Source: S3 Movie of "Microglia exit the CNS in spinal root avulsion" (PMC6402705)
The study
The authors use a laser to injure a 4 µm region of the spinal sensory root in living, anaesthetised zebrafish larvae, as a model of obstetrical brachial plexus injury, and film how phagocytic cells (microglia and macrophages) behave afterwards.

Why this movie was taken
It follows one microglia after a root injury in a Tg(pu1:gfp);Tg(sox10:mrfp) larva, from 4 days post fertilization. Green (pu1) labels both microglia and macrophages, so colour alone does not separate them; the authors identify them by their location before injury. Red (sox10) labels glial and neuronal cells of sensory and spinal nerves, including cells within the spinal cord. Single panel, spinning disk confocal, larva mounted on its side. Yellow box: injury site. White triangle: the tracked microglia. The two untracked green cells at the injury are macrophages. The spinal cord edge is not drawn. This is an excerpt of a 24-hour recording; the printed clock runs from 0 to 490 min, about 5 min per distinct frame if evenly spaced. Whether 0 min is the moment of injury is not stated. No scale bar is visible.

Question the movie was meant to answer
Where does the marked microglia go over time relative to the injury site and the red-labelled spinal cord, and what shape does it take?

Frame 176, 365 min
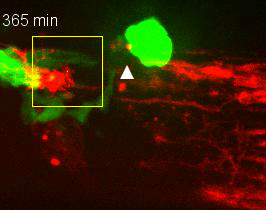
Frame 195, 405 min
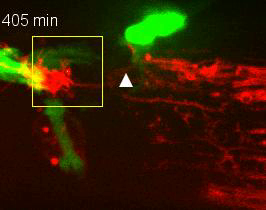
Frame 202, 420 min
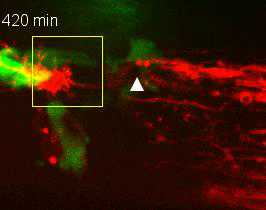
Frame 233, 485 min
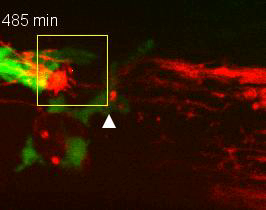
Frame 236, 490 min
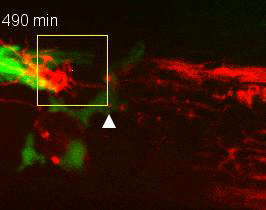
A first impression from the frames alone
Tracked phagocyte goes back to the injury after reaching the dorsal cord edge, apparently with cargo. Frames: the cell uncovered at 405-420 min elongates across the tract end, then moves ventrally at about 450-470 min and ends as a branched arch near its 0 min position, with sox10-positive bodies alongside. Inference: position may be reversible, so that a microglia shuttles between root and cord, possibly carrying root debris back toward the periphery. This differs from a single exit or a single return. No cord edge is drawn, so the crossings themselves are unproven.

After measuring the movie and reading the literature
Tracked microglia returns ventrally beside red debris
In this one recording a dim immune cell at the top edge of the spinal cord moves back down towards the injury with red bodies beside it, an event the authors themselves appear to show in Figure 2F as a return into the cord.

What cannot be tested comes first. No boundary marker exists in this movie, so a crossing cannot be shown. A saturated macrophage covers up to 88-93% of the cell's outline at 380-390 min, and dim dorsal green falls to 4-14 px then. The cell that goes ventrally is therefore only probably the one tracked earlier. My attempt to follow it at the macrophage's side failed because of glow. A red body does persist there in 18 of 18 frames from 315 to 400 min, but it could belong to either cell.

What is seen: the one tracked cell (1 of 1) moves ventrally. Between 415 and 455 min green above the tract goes from 708 to 0 px, and below it from 197 to 693 px. A bright sox10+ body is linked in 11 of 11 frames from 410 to 460 min and descends beside it, while reference bodies stay within about 5 px. At 465 min the link breaks: the step is 25 px and a dimmer body is nearer. Red bodies still lie at the cell later, but which one is unknown, and green is not raised at the body, so enclosure is not shown.

The end shape was misread. Another dim pu1+ cell occupies the starting zone from about 180 min onward and joins the tracked cell in projection from about 445 min. The tracked cell stops at the box's ventral-right corner. The box was itself moved by hand at about 455 min.

The first reader's reversibility is the paper's own result, and the direction was reversed. Fig 2F matches by eye frames at about 155, 410 and 460 min of this movie, with the dark dorsal side labelled PNS and the red tissue CNS, so ventral movement means entry into the cord. The text gives 6.25 crossings on average and debris kept on re-entry. Among 4 other movies opened, 1 (S10) shows an out-and-back, y 94 to 74 to 107; S2 and S6 do not in sampled frames; S4 is too coarse. S17 Fig shows a similar event and S21 models a return arrow. S7 and S9 Figs were not available. A review repeats the conclusion.

What is left: the figure's hour labels disagree with the movie clock for the first interval, and the 'PNS-acquired' body appears just after the cover. These are inferred from visual matching in one movie and do not bear on the paper's counts. Cause of the return is untested. Low interest.

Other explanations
1. Identity swap under the macrophage. For: 88-93% cover at 380-390 min, dim dorsal green down to 4-14 px, and a process from the neighbour's side runs up the box edge at 365-370 min. Against: same place and a red body persisting. Likelihood 0.2-0.25.
2. Final arch made of two cells. For: separate bodies, bridge only from about 445 min. Concerns end shape only. Likelihood 0.85.
3. Cell stays on one side and only overlaps in projection. For: 2D, no marker. Against: authors' z-rotation criteria in Methods, not checkable here, and their drawn line. Likelihood 0.35.
4. Bodies lie beside the cell, or are exchanged. For: link lost at 465 min, green not raised at the body. Against: 11 of 11 frames of joint movement. Likelihood 0.35.
5. Drift, focus or splice. Against: fixed bodies, tract mostly aligned within 1 px over 405-490 min. Likelihood 0.02.

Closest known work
PMC6402705 (source, opened): probably the same cell and frames; reports repeated crossings and re-entry with debris. Left over: the neighbour joining at the end, the macrophage cover and the figure time labels, which are details of one movie.
PMC10562931 (review, opened at its microglia passages): restates that microglia return to the CNS loaded with peripheral debris. Nothing further is new against it.
PMC4553390 (abstract opening only): spinal microglia engulf dying neurons; no crossing mentioned in what was seen.
PMC4181976 (abstract opening only): oligodendrocyte progenitor processes go out and retract; different cell.

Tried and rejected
Soma tracking after 470 min: jumps to the neighbour, not used. Whole-field drift of up to 8 px: on-screen annotation lies in that field; regions and fixed bodies used instead. Left-strip continuity test under the macrophage: confounded by glow, withdrawn, and with it my earlier claim that dim green stays visible through much of the cover. Automatic body track after 460 min: lost at a 25 px step (its single late hit at 490 min is a wrong object); later positions come from a check and by eye. Lower red cluster during cover: the marker contaminates the reading. Numeric matching to Fig 2F: not possible, figures were viewed only.

